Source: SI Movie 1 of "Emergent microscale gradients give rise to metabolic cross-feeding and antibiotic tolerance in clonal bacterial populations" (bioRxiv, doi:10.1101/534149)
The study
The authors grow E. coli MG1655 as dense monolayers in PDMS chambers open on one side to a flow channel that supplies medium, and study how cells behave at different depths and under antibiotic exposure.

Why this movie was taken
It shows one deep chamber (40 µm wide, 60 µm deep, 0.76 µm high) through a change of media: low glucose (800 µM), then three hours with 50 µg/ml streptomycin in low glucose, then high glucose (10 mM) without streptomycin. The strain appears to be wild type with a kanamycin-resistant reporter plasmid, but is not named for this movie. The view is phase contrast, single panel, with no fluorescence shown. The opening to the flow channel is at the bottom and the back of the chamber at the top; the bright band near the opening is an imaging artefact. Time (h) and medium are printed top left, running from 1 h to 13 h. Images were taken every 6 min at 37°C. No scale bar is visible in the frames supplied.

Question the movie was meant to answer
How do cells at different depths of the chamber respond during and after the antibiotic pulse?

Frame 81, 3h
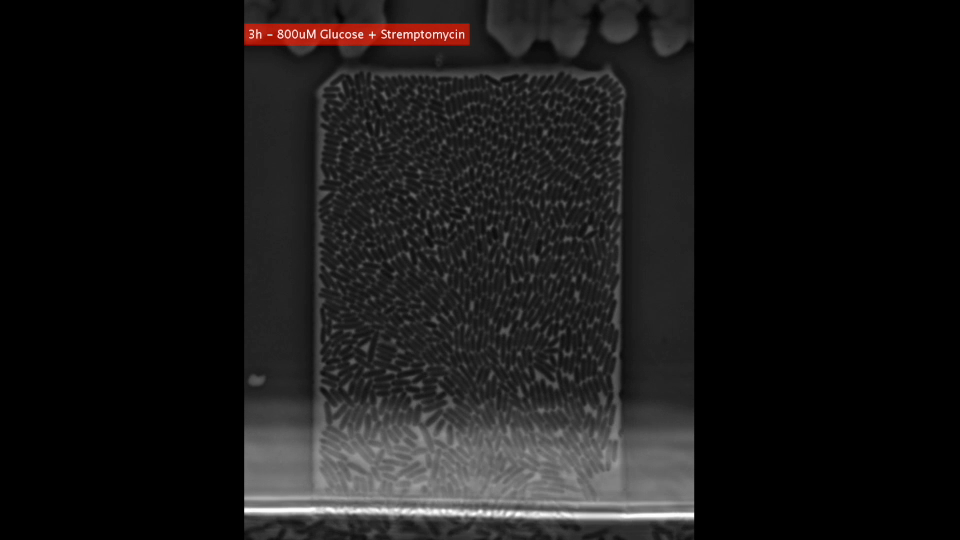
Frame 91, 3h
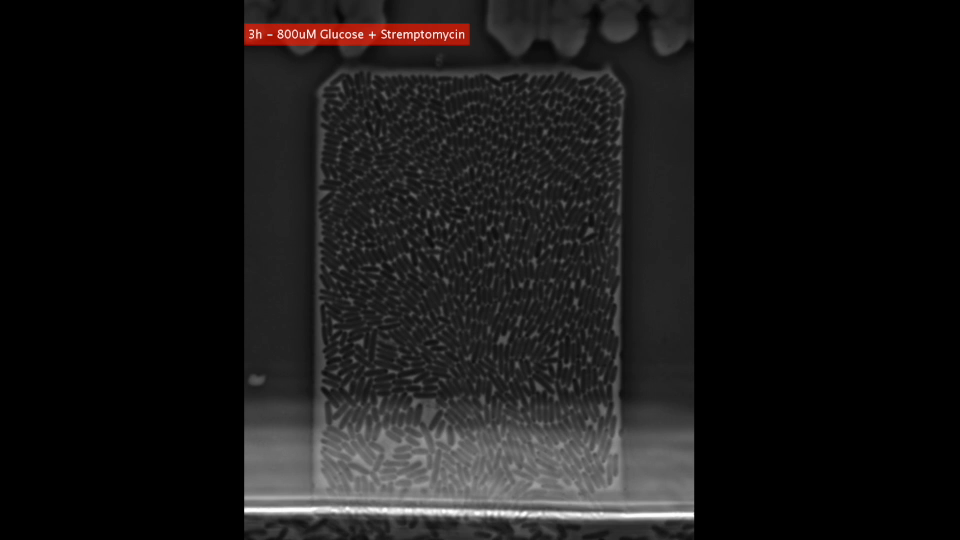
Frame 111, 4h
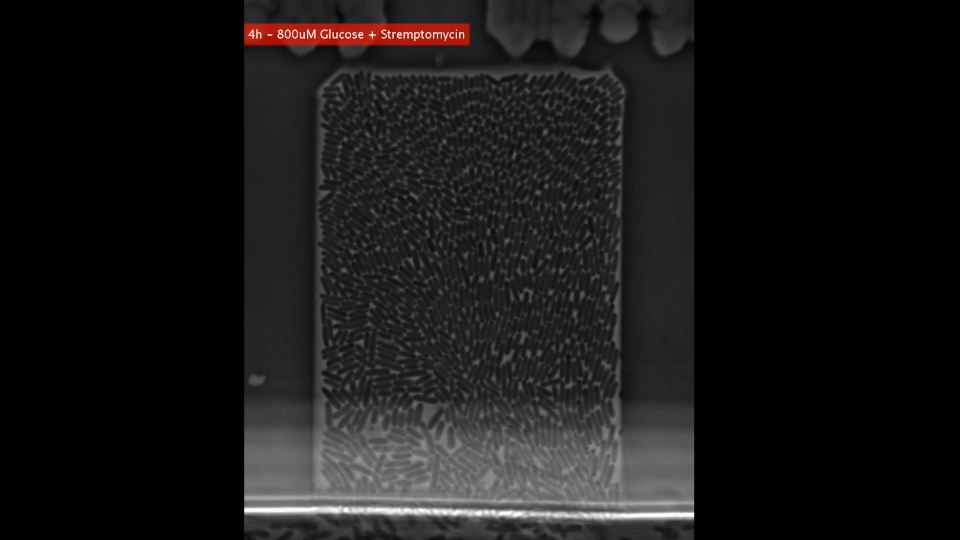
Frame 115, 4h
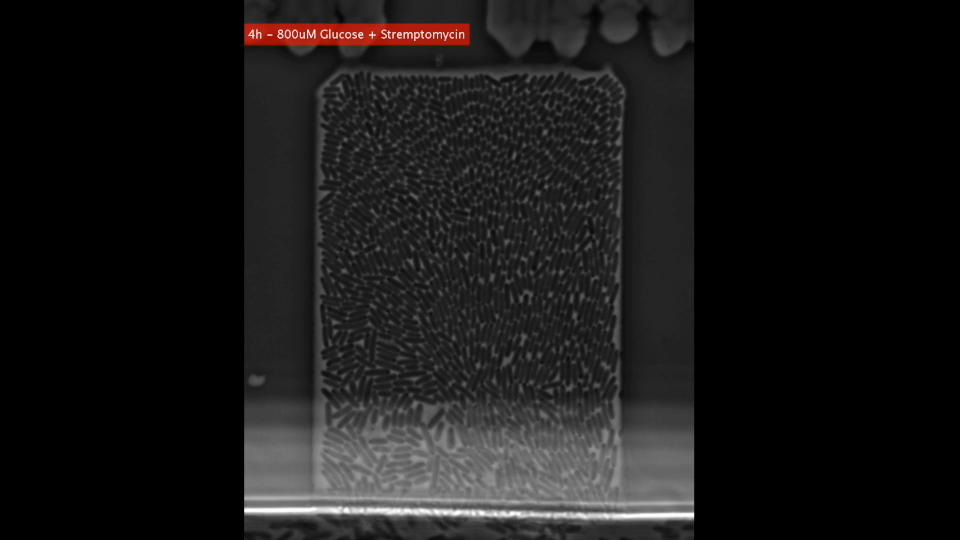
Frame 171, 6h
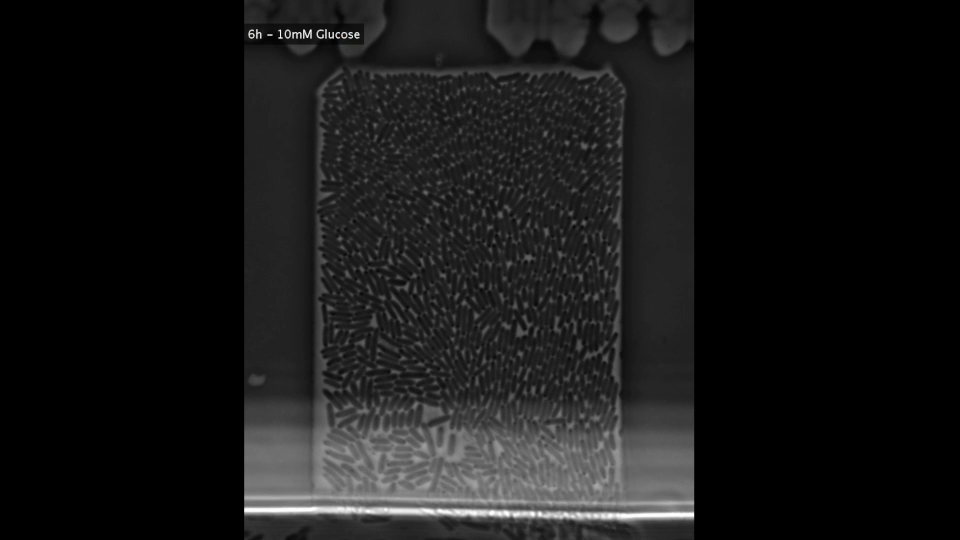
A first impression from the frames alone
Starved deep cells start growing while streptomycin and low glucose are still labelled. Frames: rows that hardly moved from 1 to 4 h begin to spread outward before the label changes to 10 mM glucose, while the front moves as a non-expanding block. Inference: arrest of the front lowers its glucose use, so damaged cells may feed those behind. The paradox is that waking should also raise drug uptake, yet progeny from this depth appear to help refill the chamber. Either growth began too late in the pulse to be lethal, or starvation left some lasting protection.

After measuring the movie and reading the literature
Starved deep bacteria resume growth before labelled medium change
In the one deep chamber filmed, starved bacteria at the back do start growing while the drug label is still on, as the paper reports and explains, but most of the early rise comes in one sudden step 40 minutes before the label changes, and whether freed food or an unlabelled change at the inlet causes that step has not been tested.

First, what could not be tested: glucose was not shown, the switch log is not available, and only one deep chamber was filmed. Cause is therefore inference throughout.

The cells sit 9-18 µm from the closed end, where little glucose arrives while the front feeds. Before drug this belt expands at 0.003 per hour, though the same flow analysis finds growth of 0.1-0.2 per hour nearer the mouth. With the drug label on, the front stops growing within about half an hour and is then carried as a block. The belt creeps up to about 0.035 per hour by 2.2 h, mainly on one side. Arrested cells use less glucose, so growth behind them is expected. The authors state and plot exactly this, and a later E. coli study under tetracycline reports the same reactivation with the same inferred cause. The first reader's observation is right and its main reading is already published.

The time course adds one caution. Most early growth is not the creep. At frames 145-151, about 40 minutes before the label changes, the belt jumps about fivefold, and the last 9 µm, silent until then, starts too. A second, independent matching method agrees: growth rises in 10 of 10 columns in both belts. These are columns of one chamber, not replicates. Two tracked patches enlarge and their rods look longer. Debris outside the chamber stays sharp while back-cell contrast falls, so focus is an unlikely cause.

A change at the inlet is my leading reading, at even odds. Growth in the middle of the chamber dips just before the step, and an earlier stall before drug ends about 2.8 h earlier, close to the planned three-hour pulse. Several measurements speak against it. The interval is not three hours. The dip continues a decline already under way. The first restart woke nothing deep. The belt is flat for an hour after the step, then rises again once the label has changed. Rises of similar size occur later in the movie, so the step is not unique. The channel shows no clear mark of a switch. A delayed response of deep cells to a dying front remains a serious rival.

The survival 'paradox' is weak either way: substantial growth began at most 0.7 h before the nominal end of drug, and viability was not marked. SI Movie 2 cannot test the step, since it has no starved zone and nearly all its cells had stopped.

Verdict: real, in the source paper; a possible timing confound in its 2-3 h window, shown in one chamber only. The switch log, or a dye in the medium, would settle it.

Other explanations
A. Front death alone explains creep and step, with a threshold or lag in deep cells (about 35% for the step). For: the paper's view; starved cells may need a lag; the pre-step slowdown can be drug acting on the middle zone, which then frees glucose for the back. Against: the step takes one or two images and spans the whole back.
B. Roof lift or mechanical relaxation (10%). For: gaps open at frames 155-160; brief overshoot. Against: expansion lasts over an hour, rods look longer.
C. Focus or drift (<3%). Two methods agree, debris stays sharp, drift below about 0.5 px.
D. Products leaking from dying cells feed the back (10% for the creep; not separable from spared glucose).
E. Lasting starvation protection: cannot tell. Substantial growth began at most 0.7 h before the nominal end of drug; no viability marker.

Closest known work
Nearest: source preprint 10.1101/534149 (opened), same movie, observation and explanation. PMC9093743 (Front Microbiol 2022; passages opened): E. coli traps fed from one edge; 100 µg/ml tetracycline slows the surface and reactivates dormant deeper cells, 'presumably because of a redistribution of nutrients'. Same phenomenon and inferred cause; differs in drug and in having an inducible tet resistance system. Left as new: only the within-pulse time course in one chamber (creep, dip, whole-back step), cause untested. PMC11104777 and PMC6194032: abstract openings only; multi-species tolerance.

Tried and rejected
First flow run returned nothing and was rewritten. Cell segmentation found a handful of cells per belt; discarded. First attempt at the independent check failed on an argument error, rerun by template matching. Flow-channel brightness and frame differences gave no clear mark at 2.3 h. Movie 2: extension is low at -1.3 to -1.0 h, near the first stall in the main movie, but those frames fade in and the values are erratic, so I do not count it. Movie 2 contrast rise at 3.5 h is probably the drawn arrow. Tracers from 9-15 µm reach about 40-45 µm by 8 h, but flow is unreliable near the mouth, so refilling by this belt is inferred.

